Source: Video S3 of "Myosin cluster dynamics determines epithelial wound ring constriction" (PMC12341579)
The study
The authors grow MDCK (dog kidney epithelial) cell monolayers around 50 µm wide PDMS micro-pillars. This makes round holes of controlled size, bordered by an actomyosin ring. They film the ring and the myosin clusters in it, and test their role with laser ablation, inhibitors and a RhoA activity sensor.

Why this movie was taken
It is part of the description of cluster behaviour, following clusters and cell-cell junctions together. Cells co-express myosin regulatory light chain fused to Kusabira Orange (MRLC-KO1, red) and E-cadherin fused to mNeonGreen (green, marks cell-cell junctions); overlap looks yellow. Single panel, with the round cell-free area near the centre. No drug or ablation is mentioned for this movie; whether the pillar was removed or left in place is not stated. The printed clock (hh:mm:ss) runs from 00:00:00 to 02:55:00 over 301 frames, about 35 s apart if evenly spaced. Scale bar 50 µm.

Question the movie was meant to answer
Do myosin clusters at the wound edge move relative to the cell-cell junctions, and if so, how?

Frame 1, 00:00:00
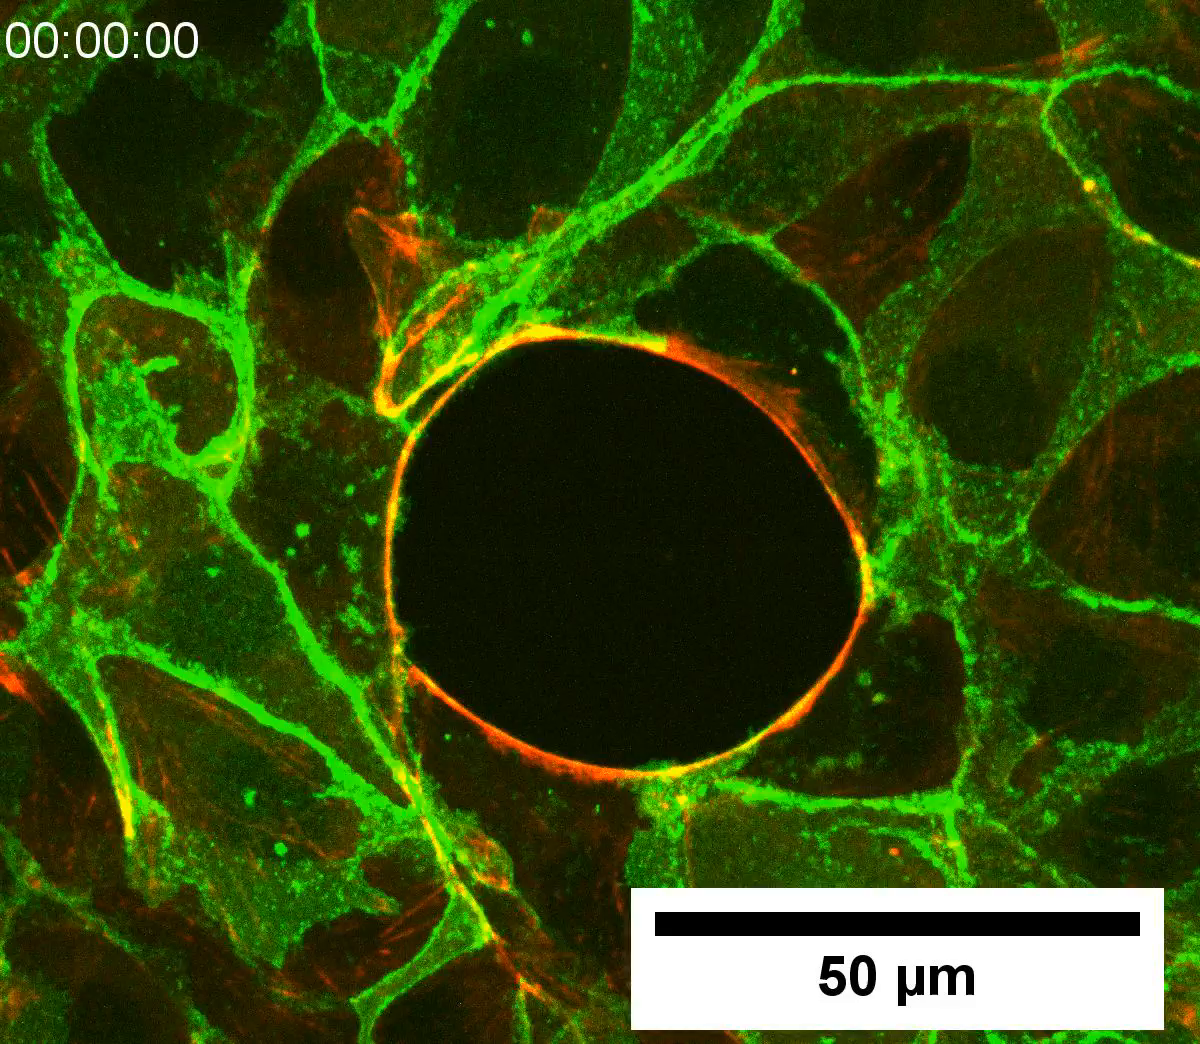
The MDCK cells form an epithelial sheet around a cell-free hole, each adding one segment of actin and non-muscle myosin II to a shared contractile ring. MRLC-KO1 reports where myosin II sits, though not whether it is phosphorylated or pulling. E-cadherin-mNeonGreen marks the adhesions that couple neighbours; where these junctions reach the margin, they normally link one cell's segment to the next, so tension can pass around the hole. In other epithelia, such rings close wounds by purse-string contraction, often together with lamellipodial crawling. Here the junctions serve as reference points: myosin clusters could stay fixed between them, be carried along with them, or travel past them.

At the start, the ring is already assembled, with myosin lining nearly the whole margin of a hole about 50 µm across, close to pillar size, so little closure has probably occurred. The edge is smooth, with no obvious lamellipodia. Myosin is uneven: it is dense along the top and lower margins, and fans back into the cell at the upper right, where the cortex probably merges with actin bundles. Junctions meet the ring at several points, and at the lower left the adjoining segments form a notch. E-cadherin overlaps myosin along parts of the ring, perhaps where neighbours overlap. A single frame cannot show whether these enrichments are moving clusters.

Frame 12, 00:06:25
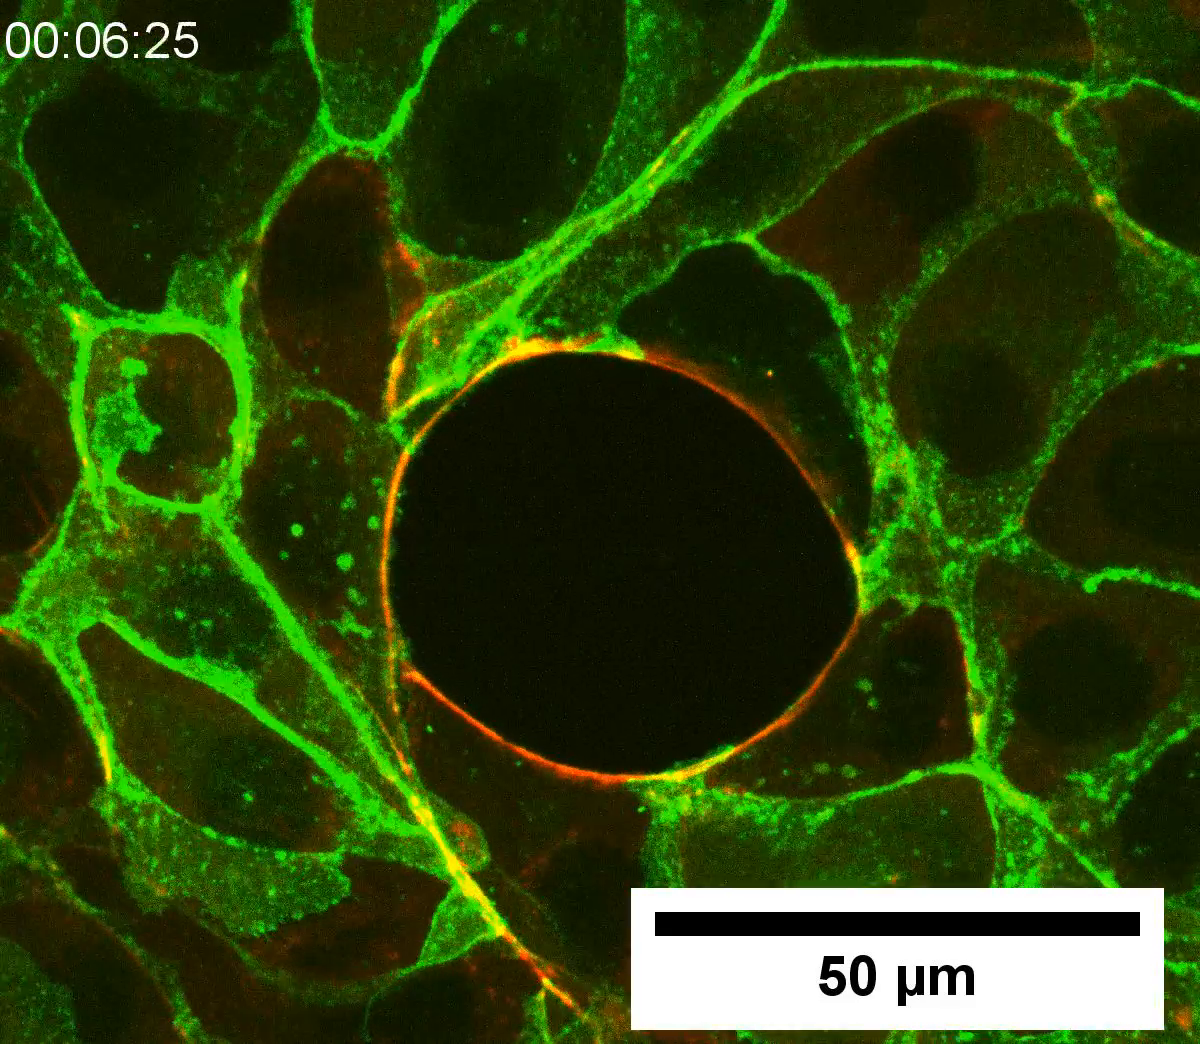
The ring has stayed continuous while its outline shifted slightly: the upper margin moved inward by about 1-2 µm, the lower margin hardly moved, and the width is nearly unchanged. The edge now bends more sharply at the right-hand junction, with straighter segments on either side. This fits neighbouring cells shortening their actomyosin segments between E-cadherin anchors, though tension is inferred here from shape alone.

Myosin in the upper-right fan and along the lower margin has narrowed to a thin line. Those cells may be compacting myosin into the cortex or losing it, but stress fibres fade in cells far from the hole too, largely by the last frame, so a focal shift toward the apical side probably explains much of the thinning. The fan fading with the stress fibres fits its being part of similar actin bundles.

Myosin is now concentrated beside the right-hand junction, and the lower-left notch persists. No cluster can yet be followed past a junction, so six minutes do not settle whether they move relative to one another.

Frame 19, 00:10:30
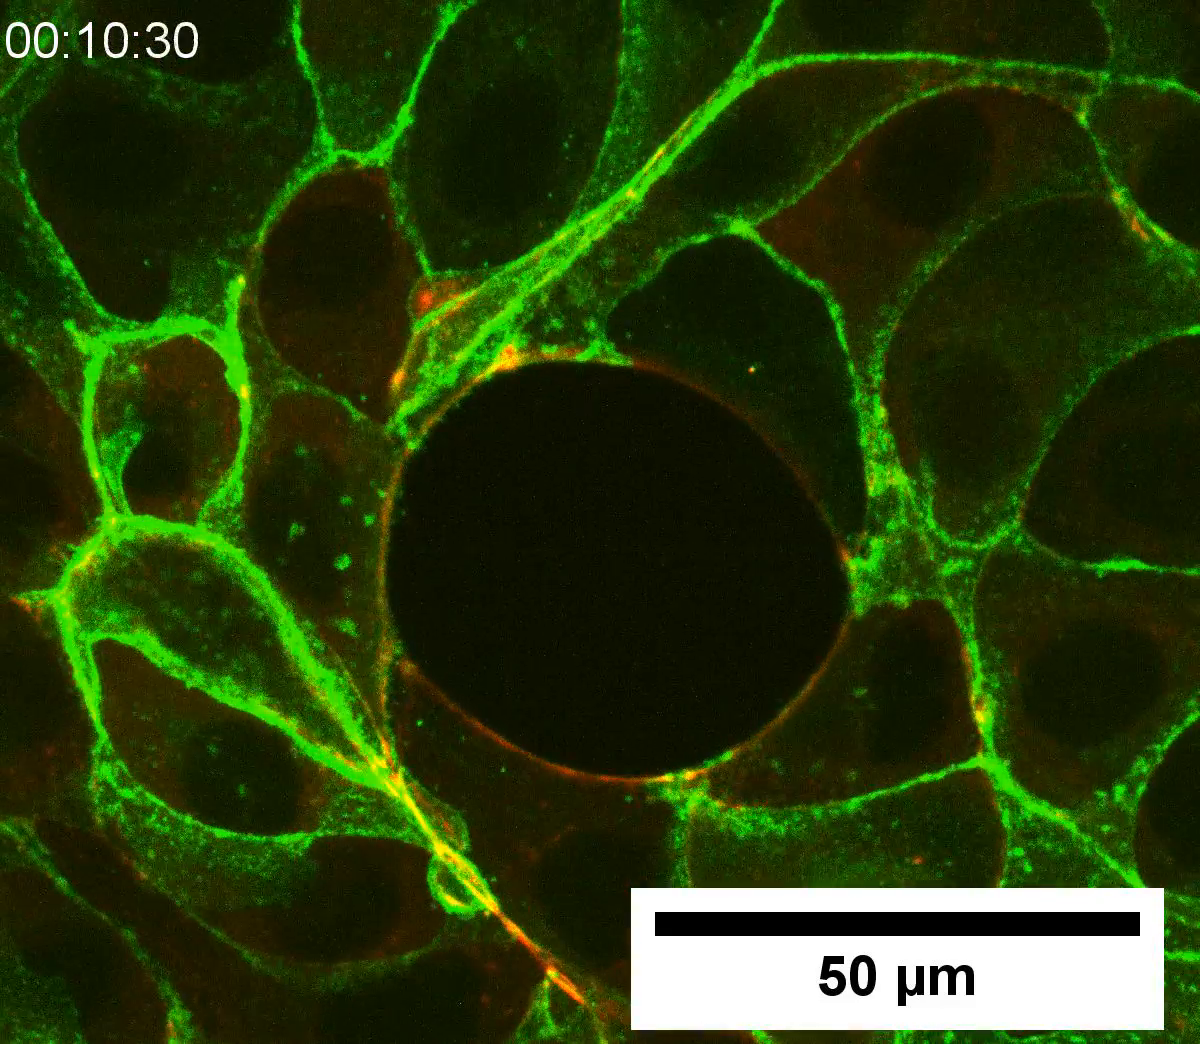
The ring keeps its continuity, but MRLC-KO1 falls around most of it, first gradually and then clearly by the end. I doubt this is real disassembly. Over the same minutes, cells left of the hole change as if sampled at a higher level: the flat E-cadherin-bearing sheet, probably a basal extension under a neighbour, shrinks to a rim, and the two junctions flanking a wedge-shaped cell draw into a sharper outline. Retraction and cell-shape change could contribute, but continued focal drift toward the apical side explains these changes together.

Myosin does not fade evenly. A compact accumulation remains at the upper left, beside the E-cadherin-rich junction, with a smaller one near the right-hand junction. These are plausible clusters, and neither has clearly moved relative to its junction. The upper and right margins have moved inward by about 1 µm while the lower margin and notch hold. That fits slow contraction, but a sloping hole wall would give the same shift.

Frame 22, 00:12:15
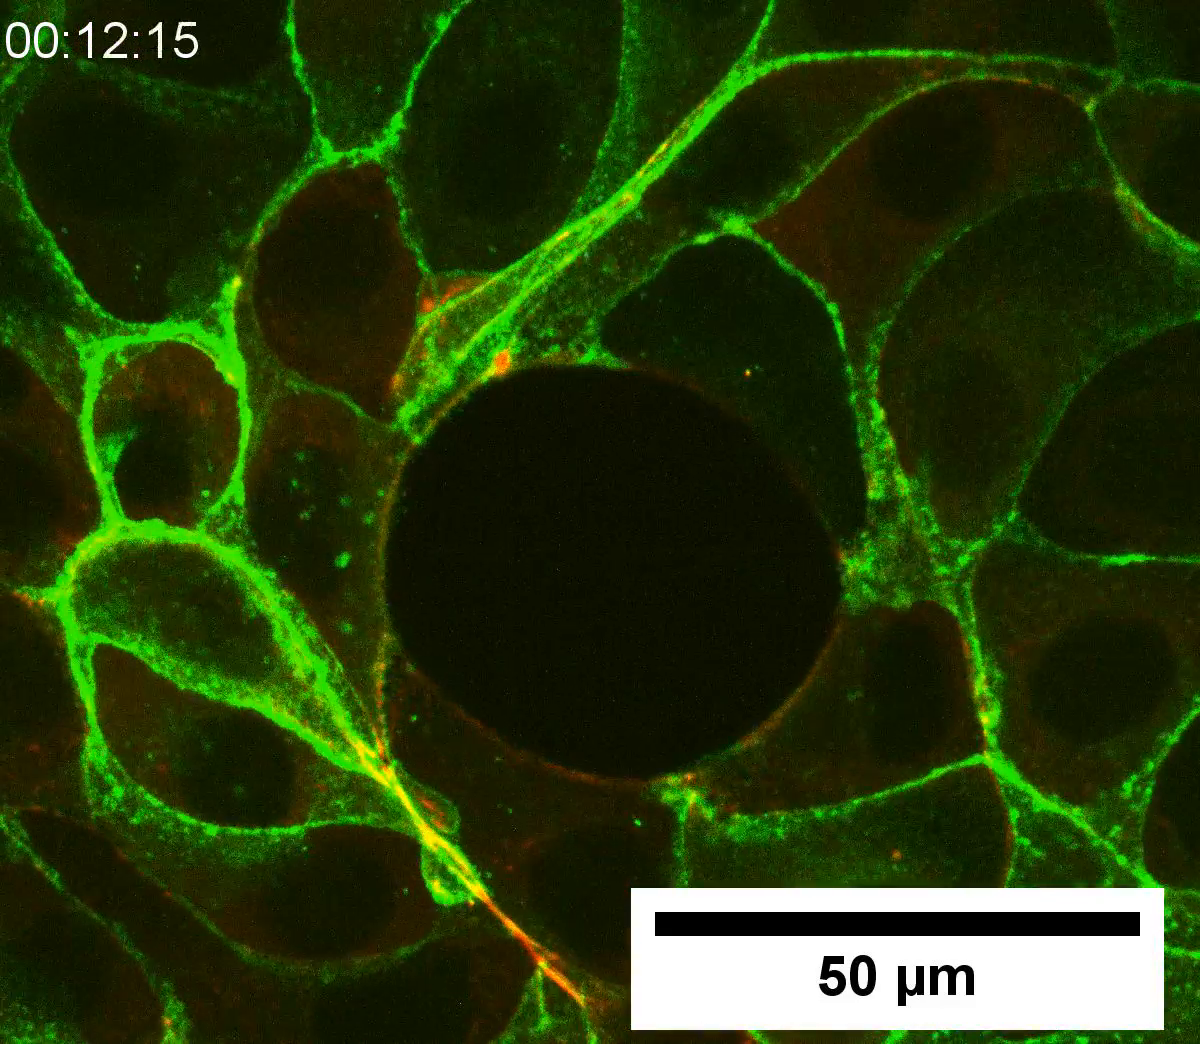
The ring cells are still losing MRLC-KO1 signal along most of the margin, most clearly in the segment below the lower-left notch, yet the edge stays smooth. If the ring were really coming apart under tension, I would expect it to recoil outward. Instead, the right margin sits about 1 µm further in and the top slightly lower. Slow contraction or a sloping hole wall sampled at a higher level could both give this.

The neighbours favour the focal explanation. In the wedge-shaped cell, the hole-facing junction spreads from a compact band into a wider, speckled one, as a tilted contact would when sectioned obliquely. This weakens my earlier suggestion that cell-shape change sharpened its outline. The small E-cadherin loop nearby fills in, probably the cap of a membrane protrusion, though collapse is possible.

The upper-left myosin cluster outlasts the fading and now stands out more clearly from E-cadherin. Its shift of roughly half a micron is too small to call movement relative to the junction.

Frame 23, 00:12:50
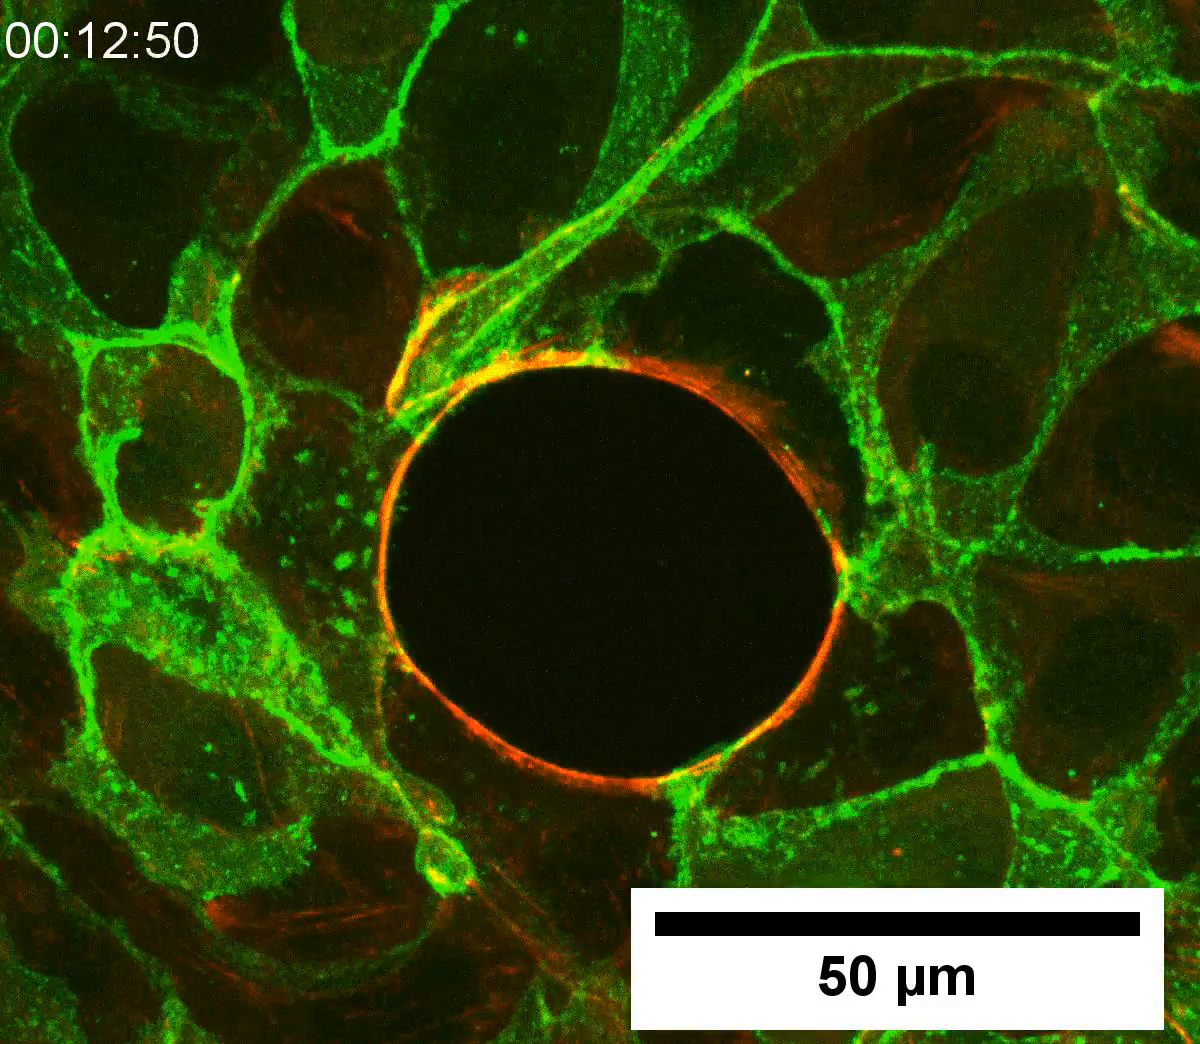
The ring was intact all along: within 35 seconds MRLC-KO1 again lines nearly the whole margin, including the segment below the lower-left notch. Myosin recruitment through RhoA can be quick, but cells far from the hole regain stress fibres at the same moment, the upper-right fan returns, and speckled E-cadherin membrane again spreads over the wedge-shaped cell and under its neighbours. Such a tissue-wide switch is best explained by refocusing to a more basal level, confirming that the fading was mainly focal drift and placing most of the ring's myosin low in these cells.

The right margin steps about 0.9 µm further in at the refocus, so the hole is slightly narrower at this lower level. Upward focal drift should then have moved this margin outward, so its slow inward shift before now was more likely contraction. Compared with the first frame, which also showed basal stress fibres, the right and top margins have advanced by about 2-3 µm.

The compact upper-left cluster now merges into a broad myosin band overlapping E-cadherin. It may lie above this level, so its position here cannot be compared with earlier frames. Tracking clusters against junctions should restart from this plane.

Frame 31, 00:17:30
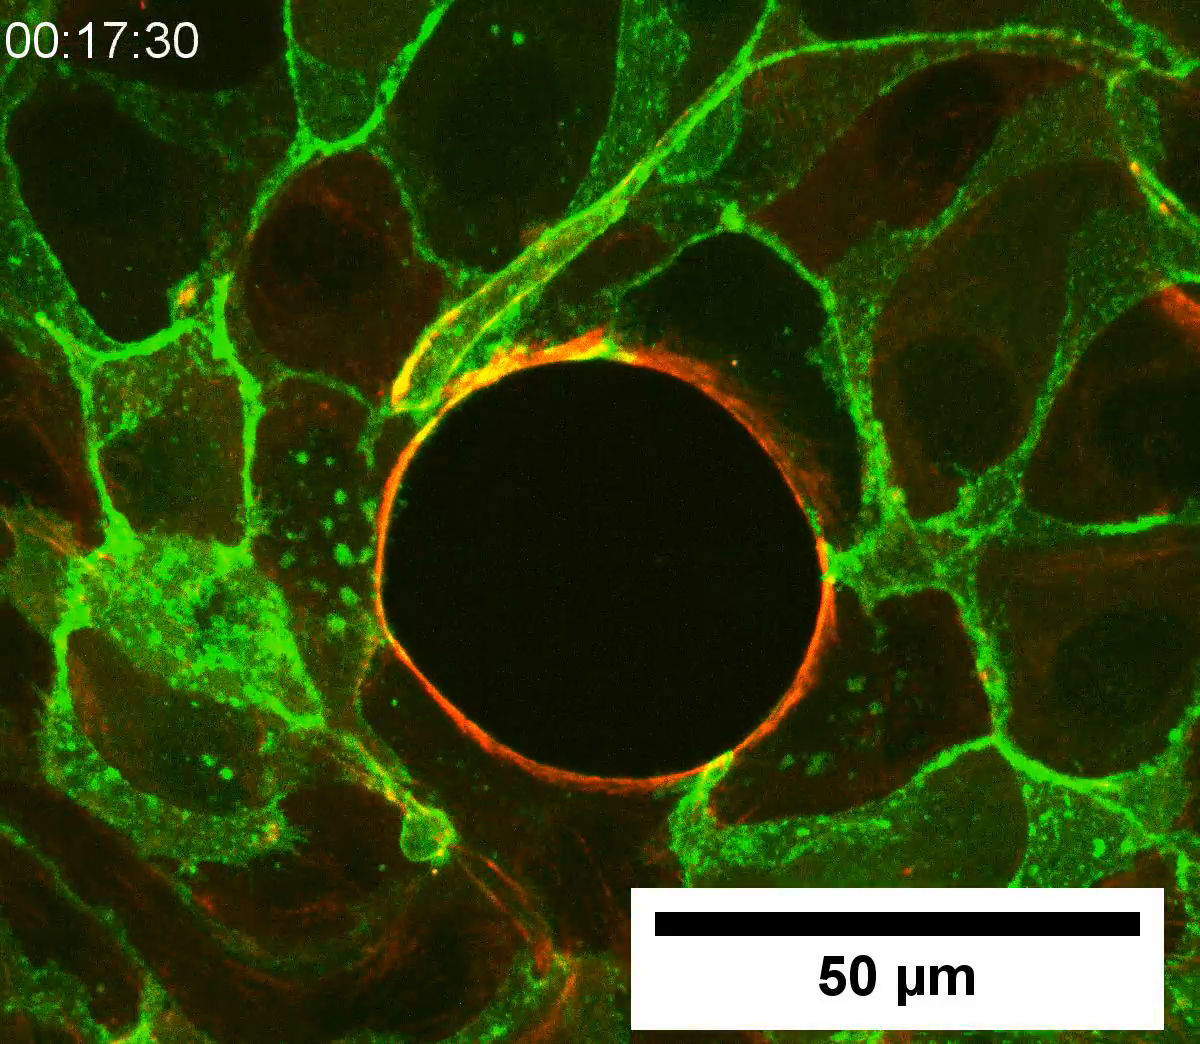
The ring is now deforming for real, with segments changing length between junctions. The right-hand junction moves inward steadily by about 1.5 µm while myosin II still lines the margin. Neighbours show as much or more speckled basal membrane, and refocusing that way moved this edge inward, so slight further drift could contribute. But the left, top and bottom margins hold or move slightly outward, which a sloping wall would not explain, so local contraction is likelier.

The lower-left notch also slides about 2 µm up the margin and sharpens. The left-hand cell's segment therefore shortens, while the segment below the notch lengthens although it is rich in myosin. One cell may be out-pulling its neighbour, but cells behind the notch also shift away from the hole and could be dragging it.

At the top, myosin gathers into a small peak beside an E-cadherin-rich contact, while the upper-left accumulation loses its outer part. No cluster has clearly passed a junction, but junctions themselves move, so clusters must be measured against them.

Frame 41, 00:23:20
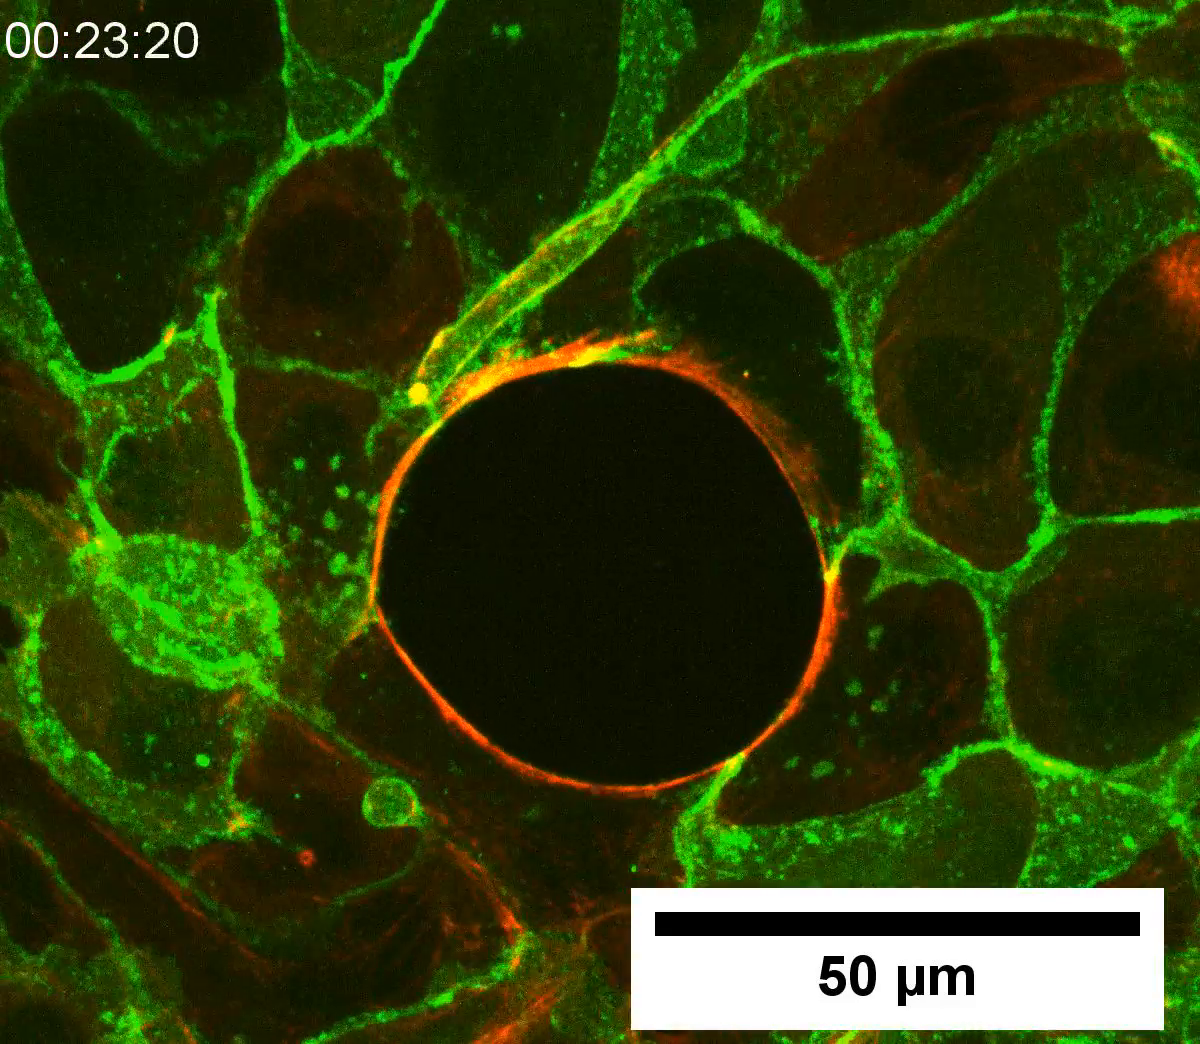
The ring cells are redistributing margin length between themselves rather than closing the hole. The lower-left notch slides another 2-2.5 µm up the margin, so the left-hand cell's segment keeps shortening and the segment below lengthens and straightens. Myosin II looks denser in the shortening segment and thinner in the stretched one, as expected if filaments compact on one side and are diluted on the other.

The notch also moves about 1 µm outward. Behind it, the E-cadherin-rich cell rounds up as its hole-facing tip withdraws roughly 5 µm, fastest near the end, and the nearby loop follows. This strengthens the idea that the neighbours are dragging the notch, perhaps alongside unequal pulling. The right-hand junction's inward movement has stalled.

At the upper left, the tip of the E-cadherin-lined strip draws back and condenses into a compact spot shared with myosin. The top myosin peak extends clockwise by about 5 µm with sparse E-cadherin along it, but the bright E-cadherin contact at the margin itself shifts only 1-2 µm, slightly clockwise and then back the other way. The front of this myosin and the contact therefore do not simply move together.

